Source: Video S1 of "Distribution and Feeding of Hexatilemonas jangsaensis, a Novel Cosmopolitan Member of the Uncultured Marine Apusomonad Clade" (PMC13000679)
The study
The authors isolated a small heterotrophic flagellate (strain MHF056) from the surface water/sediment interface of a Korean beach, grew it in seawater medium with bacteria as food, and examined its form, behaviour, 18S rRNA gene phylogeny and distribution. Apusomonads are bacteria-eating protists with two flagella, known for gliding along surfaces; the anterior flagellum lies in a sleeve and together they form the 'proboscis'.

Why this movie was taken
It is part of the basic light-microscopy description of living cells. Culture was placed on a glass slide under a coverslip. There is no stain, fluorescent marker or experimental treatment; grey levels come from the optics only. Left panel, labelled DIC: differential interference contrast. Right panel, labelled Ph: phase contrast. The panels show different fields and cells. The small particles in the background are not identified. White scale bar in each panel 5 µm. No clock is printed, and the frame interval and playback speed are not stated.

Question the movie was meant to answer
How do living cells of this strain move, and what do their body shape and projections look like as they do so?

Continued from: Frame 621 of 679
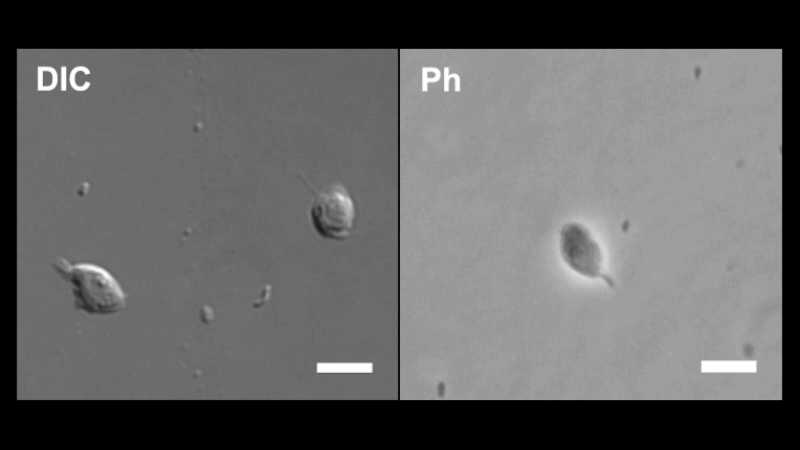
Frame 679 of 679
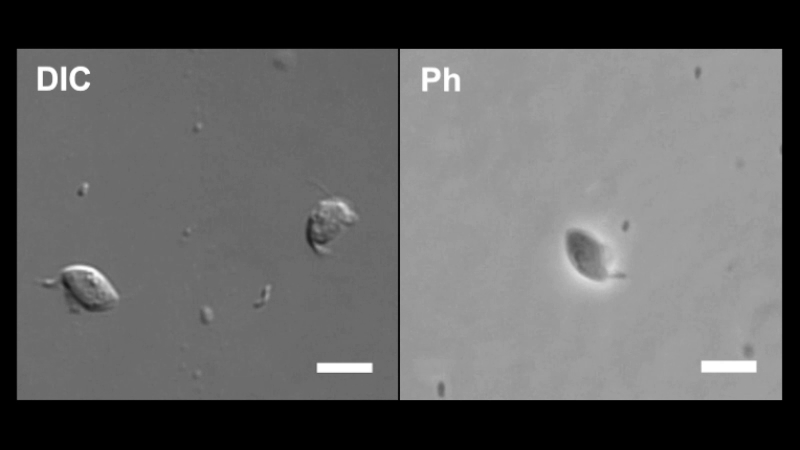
All three cells keep beating and creeping slowly, and all end as variants of the half-moon seen at the start: a convex back and a flatter or hollowed face, with the proboscis at one corner. The upper DIC cell changes most. It pivots by roughly another 30° in the same sense as its proboscis folds across the front and re-extends about twice. Its thin rim and ring-like body fade, and the opposite face flattens to a ragged edge with a sharp corner. Further rolling could explain this, as could ventral cytoplasm pulling in beneath a stiffer pellicle. The trailing thread swings by only about 10° and so still points back along the old path. In another gliding flagellate, Mantamonas, the trailing flagellum likewise follows the cell's path through turns (PMC10492846), so this favours a posterior flagellum.

The lower DIC cell advances a little under 1 µm as its proboscis folds and re-extends. Its lobe shrinks to a small ragged fringe on the underside, probably ventral cytoplasm being withdrawn.

The phase-contrast cell creeps about 0.8 µm and regains a hollow beside its proboscis, so these hollows recur. The nearby particle stays put; no feeding has been seen.

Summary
These bacteria-eating cells probe with an almost constantly beating proboscis while gliding slowly and unevenly along the glass, and they reorient by pivoting nearly in place. In apusomonads generally, the posterior flagellum is thought to drive gliding and a dorsal pellicle stiffens the back; neither role is tested here. With no stated frame interval, frame numbers serve as times.

To about frame 195, the three original cells creep only about 2 µm each or less, and the upper DIC cell pivots by about 90° (1–163). A fourth cell enters by 59, glides and turns through 121, and parks by 163. The upper DIC cell then glides proboscis-first along its new heading, covering roughly 12 µm from 195 to the end. It trails splayed threads at 295 and one fine thread from 379. The fourth cell resumes gliding by 233, pivots and leaves by 431. The phase-contrast neighbour pivots (261–335) and then creeps the other way; the lower DIC cell pivots sharply around 400 and creeps off. Both end 3–4 µm from where they began. Outlines shift reversibly between half-moon, oval, teardrop and angular forms, through ventral reshaping, rolling or both. A rod rests against the lower DIC cell's proboscis base from about 391 to 475, then is lost; no feeding is visible.

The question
The movie answers this largely. It shows slow, proboscis-first gliding with near-pauses (103–163, 195–679), pivots with little travel (103–163, 261–335, 379–431, 597–679), and beating that continues whether or not a cell travels. Body shape is variable: half-moon (1), blunt oval (163), angular with corners (295), concave-faced (479–527), convex-backed with a flatter face (679). The proboscis persists, while lobes, corners and fringes come and go. A fine rear thread is faint from about 67 and clear at 139–163 in the lower DIC cell, and clear at 379–679 in the upper one. The movie does not show what generates thrust, identify the thread with certainty, or separate reshaping from rolling. Speed cannot be calculated.

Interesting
First, every large turn is clockwise as viewed: all four cells swing by about 90° or more this way, and return swings are smaller. A fixed asymmetry, perhaps in how the flagella are set, would explain it. Confidence is good for the pattern in these few cells, low for the cause. Tracking many cells, viewed from a known side, would test it.

Second, beating and travel are poorly coupled, and the proboscis touches particles without eating them: it pushes one about 2.5 µm (by 359) and loses the rod (475). It may sense, sort or stir rather than propel. High-speed imaging with tracer beads would help.

Third, hollows, lobes and corners recur on the flat face beside the proboscis (121, 295, 479, 679). In the companion feeding movie of this species, lobes rise from that same face and a rod-shaped bacterium passes through it into the body. The lobes here are therefore probably feeding pseudopodia working without prey, with moderate confidence; rolling still contributes. Actin labelling or inhibitors would test this.

Fourth, the rear thread is towed, its tip keeping pace with the body, and holds the old heading while the cell pivots (597–679). That favours a posterior flagellum, though sticky trailing pseudopodia may also form at 295. Tubulin and actin labelling would distinguish them.

